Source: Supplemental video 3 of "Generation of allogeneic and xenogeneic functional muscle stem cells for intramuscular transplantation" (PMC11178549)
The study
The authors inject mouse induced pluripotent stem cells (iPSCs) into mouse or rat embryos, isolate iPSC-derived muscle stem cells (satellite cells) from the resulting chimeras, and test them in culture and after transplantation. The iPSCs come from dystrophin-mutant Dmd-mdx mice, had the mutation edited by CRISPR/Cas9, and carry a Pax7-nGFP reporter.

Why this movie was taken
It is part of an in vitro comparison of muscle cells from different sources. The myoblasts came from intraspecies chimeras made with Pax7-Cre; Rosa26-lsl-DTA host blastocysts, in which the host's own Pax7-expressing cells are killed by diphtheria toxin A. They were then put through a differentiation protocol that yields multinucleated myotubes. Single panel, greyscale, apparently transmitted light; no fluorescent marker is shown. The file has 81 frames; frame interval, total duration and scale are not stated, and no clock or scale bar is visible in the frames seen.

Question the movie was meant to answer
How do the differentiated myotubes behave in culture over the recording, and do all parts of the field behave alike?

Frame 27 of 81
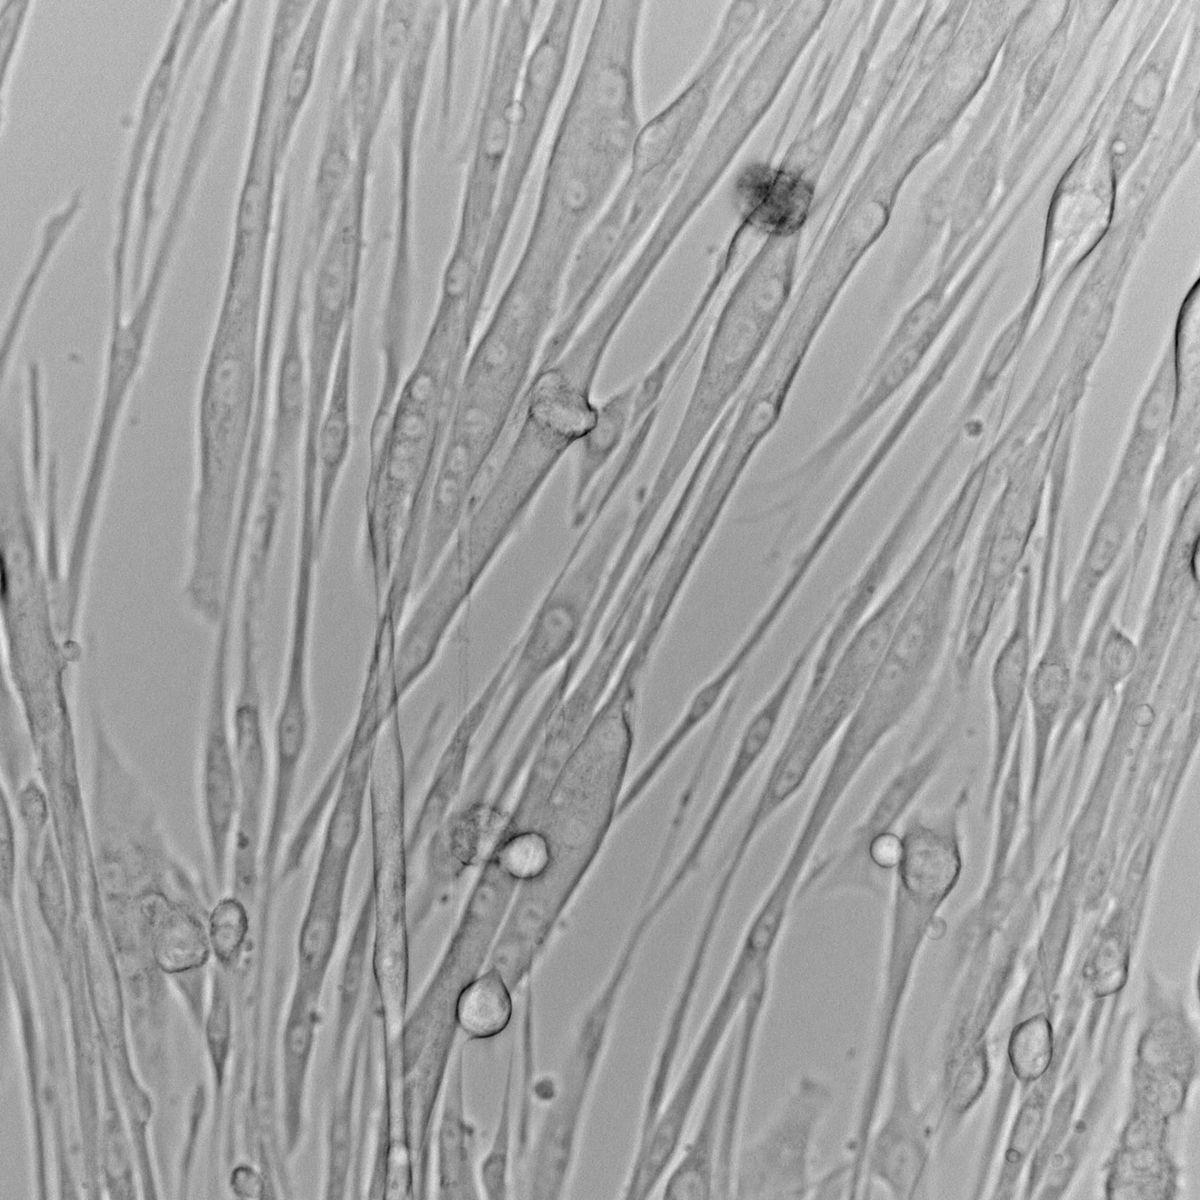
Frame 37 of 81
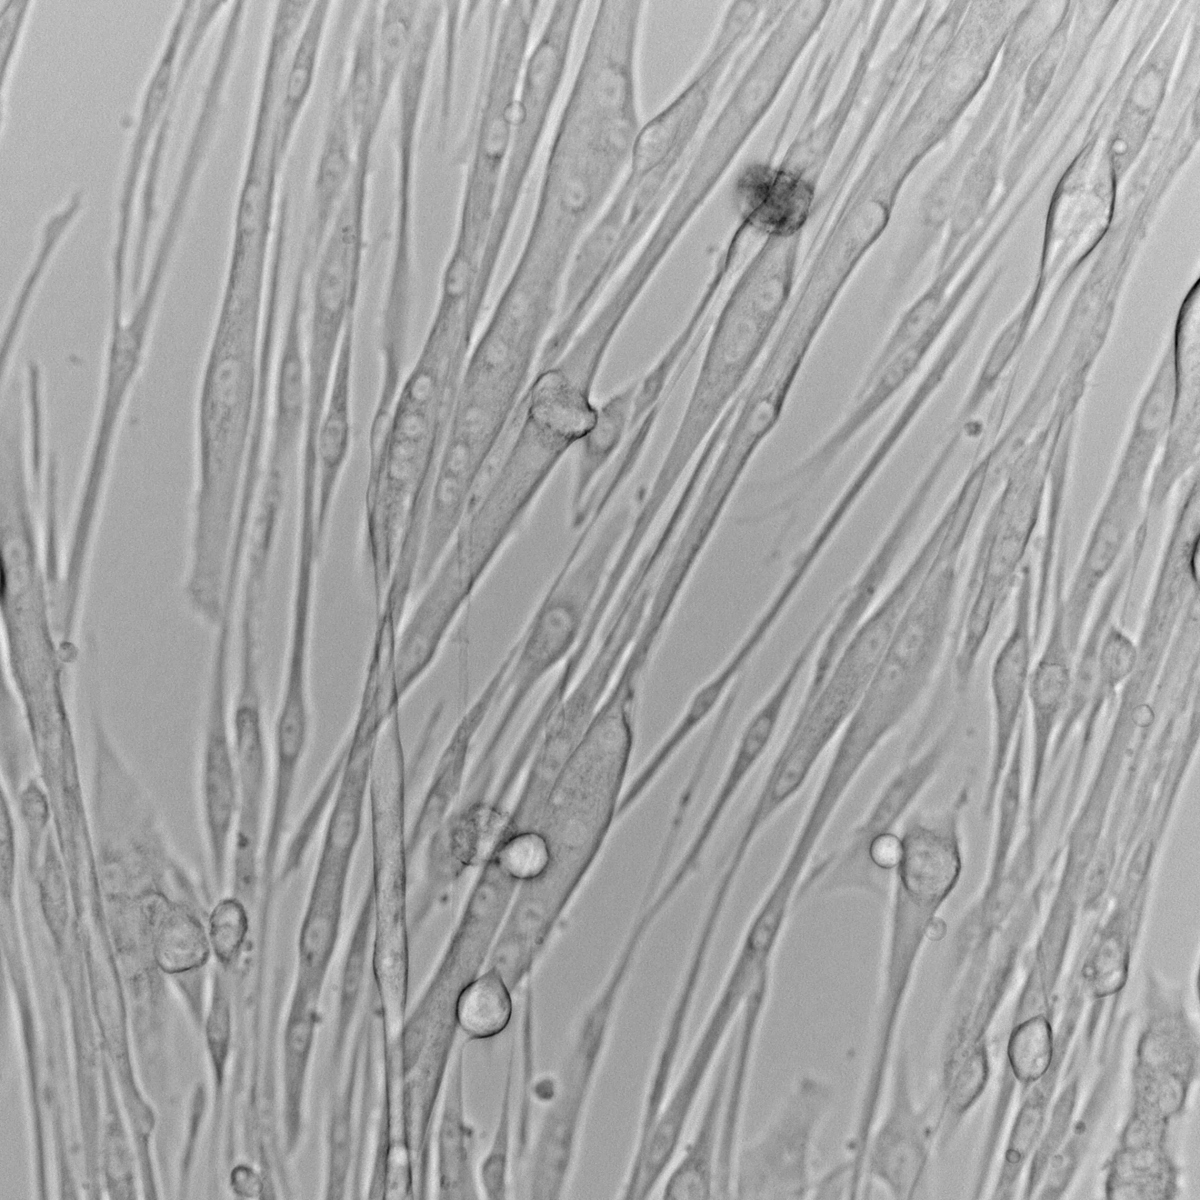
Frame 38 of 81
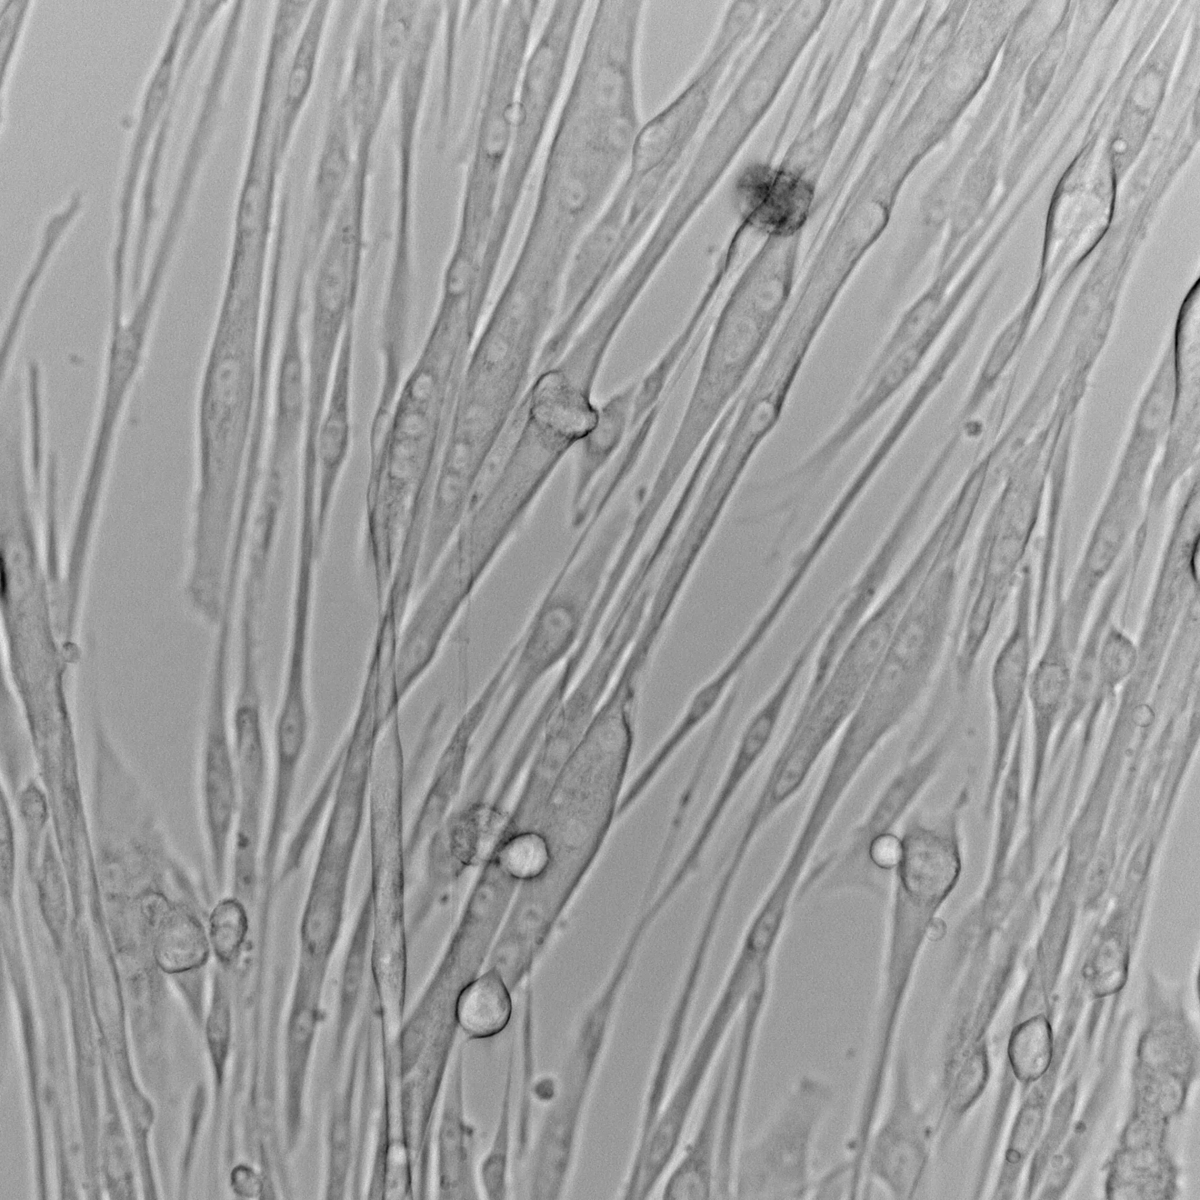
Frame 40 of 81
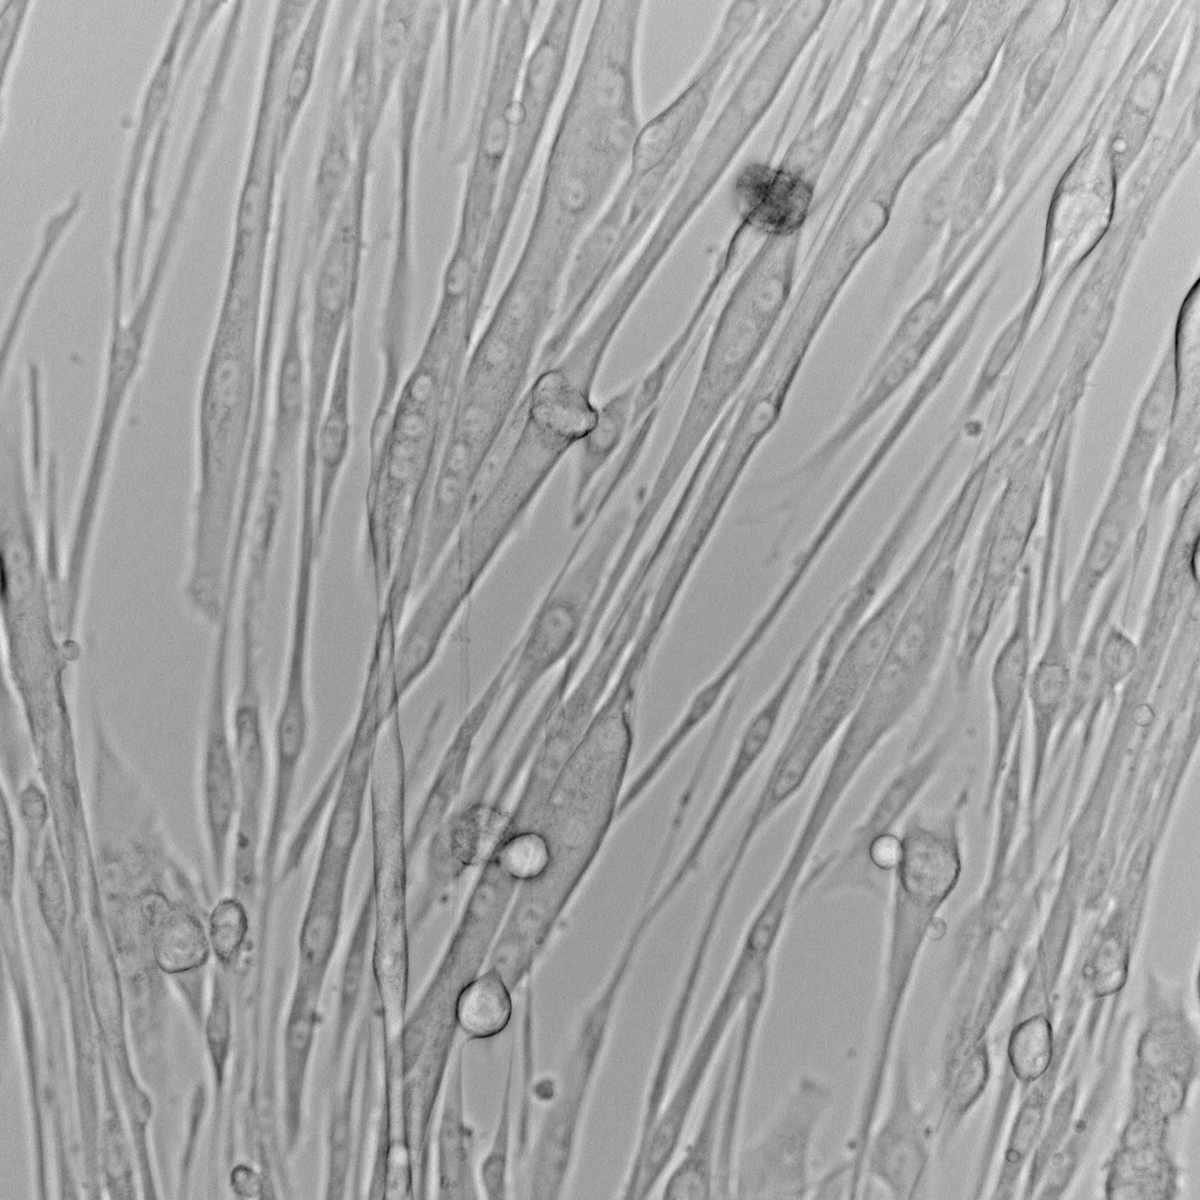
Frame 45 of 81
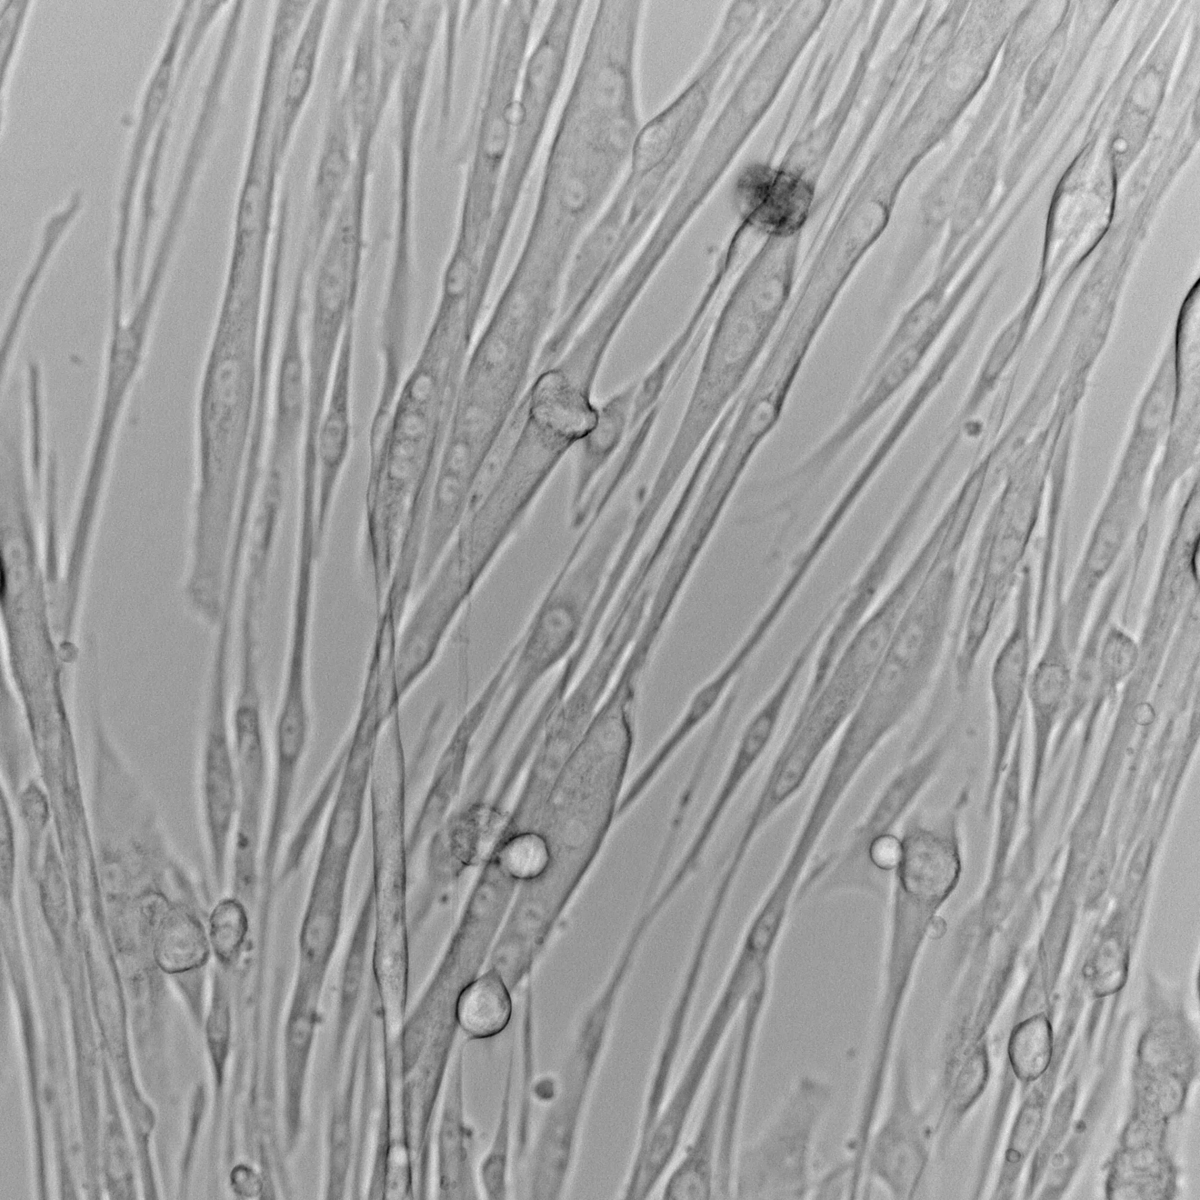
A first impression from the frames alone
The bundle's beat seems to switch mode near frames 27 to 30 instead of speeding up gradually. My notes place shortened states near frames 4, 10, 15-16, 20-21 and 27, five to six frames apart with a pause at the extended length. The next are at 30, 32 and 35, two to three frames apart. Spacing is about four frames from 35 to 48, then mostly two to four to the end, with incomplete relaxation around frames 53 to 57. A step followed by an irregular fast regime differs from the slow drift expected from gradual warming. It could be a membrane excitability switch, a second fibre in the bundle joining with its own rhythm, or two interleaved pacemakers. Undersampling could also produce an apparent rate change, although the multi-frame pause at frames 23 to 25 argues against simple aliasing early on.

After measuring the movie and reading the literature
Cultured muscle bundle doubles its beat rate
One bundle of cultured muscle fibres roughly doubles its twitch rate during the movie and its twitches get shorter, but a sudden switch near frames 27 to 30 is not shown: it depends on one ambiguous twitch.

The sudden switch near frames 27-30 is not shown. Across nine automatic beat lists (three sections of the bundle, three thresholds) a step beats a plain trend by more than 0.3 BIC units in none, and its best place wanders from frame 26 to 35 to 43. A step at 26 is favoured only if a dip at frame 31, 6-14% of the full swing, is counted as a beat; smooth drift then matches it in 3-4% of simulations, and in 19-47% without that beat. A true simulated step overlaps the smooth case, so the test cannot exclude one either.

What is seen is a real change in one bundle of one movie. Muscle cells grown without nerves often twitch by themselves. This bundle first shortens within about one frame, relaxes over two to three and rests; the rest at frames 22-25 is genuine. Beats rise from 5 to 7 to 9 per third of the movie. Contractions shorten from three frames to mostly one or two (rho -0.66, 21 beats), and at frames 54 and 56 relaxation is incomplete. The reader's beats at 30 and 32 are one contraction with a dip between. Early intervals are longer than middle ones (p about 0.02), and shortening seems to continue after frame 50, though this is weaker if the dip is a beat (p=0.005 or 0.11).

Two proposed mechanisms can be weighed. A second fibre joining is not supported: upper, middle and lower bundle move together in every third, r 0.96-0.99. Stretched frame spacing or stage warming would shorten interval and twitch together, as seen, but the centre group slows from 6 to 4 to 3 twitches. Two attempts at an independent clock failed. An excitability change in the membrane is untested; there is no voltage, calcium or temperature signal.

Companion movies are mixed. In video 2 one group shortens its intervals from 6-8 to 3-5 frames; a second fibre has flat beat counts but a rising spectral peak, and a third slows. Two regions of video 5 rise slightly. Video 4 starts and stops. Unsteady rhythm thus occurs in at least two of the four other movies.

The paper says only that the myotubes contract spontaneously; Figures 2, 3, 6 and 7 and Supplemental Figures 8 and 9 plot no beat rate. The nearest paper opened, PMC5095645, records spontaneous bursts in coupled, nerve-free myotubes. I rate this as one new example of a known kind. Original timestamps and faster imaging would decide between step and drift.

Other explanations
1. Abrupt excitability switch at 26-30 (about 15%). For: early against middle intervals p about 0.02; relaxed dwell 2-4 frames before, 1 frame at 29; step favoured if the 31 dip is a beat. Against: 0 of 9 automatic onset lists favour it by more than 0.3 BIC; break position wanders 26-43; shortening goes on after 50; four intervals before the step.

2. Second fibre joining or two interleaved pacemakers inside the visible bundle (under 5%). Against: 3 of 3 sections keep one waveform in every third. A hidden source driving the whole bundle is not excluded.

3. Uneven frame spacing or dropped frames (about 7%). For: rate and duration change together; frames 29-30 go from almost relaxed to mid-beat. Against: the centre group does not speed up. An intended clock from twitch tails failed: those twitches last one frame both early and late, so they cannot measure frame spacing; a Brownian-type clock was inconclusive. File timestamps were not available.

4. Slow warming or another stage-wide change (about 10%). For: gradual rise with shorter twitches; a group in video 2 also accelerates, and the spectral peak of a second fibre there rises (0.30, 0.32, 0.39), as do two regions of video 5 slightly (0.25 to 0.29). Against: beat counts of that second video 2 fibre are flat (7,7,6) and another falls (6,4,2); the centre group here slows. Right-hand round bodies drop from 0.355 to 0.293, but aliasing could hide a rise. No temperature record.

5. Pure aliasing (under 5%). Against: fast shortening and multi-frame relaxation are resolved early and traceable late.

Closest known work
Nearest: PMC5095645 (opened). Neuron-free rat myotubes in culture fire spontaneously in bursts, are electrically coupled to neighbours, and current injection changes the frequency of their subthreshold potentials. Same: spontaneous, unsteady, coupled activity. Differs: electrical recording; no progressive doubling of beat rate or step in the passages read. Left as new: only this one example of a rate doubling with twitch shortening in gene-edited chimera-derived myotubes.
PMC4672046 (opened): contracting human stem-cell myotubes with repetitive spontaneous action potentials; neurons present; no rate drift in the passages read.
PMC7712960 (opened) and PMC8534131 (opened): iPSC myotubes, mainly electrically driven; no spontaneous rate change in the passages read.
PMC4273590 (abstract only): fibrillation from spontaneous sodium-channel activation; related mechanism, not tested here.

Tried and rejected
Drift and repeated frames: not present at a size that matters. Second fibre: one waveform throughout. Brownian clock for frame spacing: inconclusive. Twitch tails of other fibres as a clock: failed, twitches are one frame long early and late; an earlier statement that other twitches 'do not decay faster' compared different fibres and is withdrawn. Illumination varies by a few percent and was normalised. Step, linear, quadratic and simulated rates: depends on the frame-31 dip; onset-threshold sweep: no preference for a step.

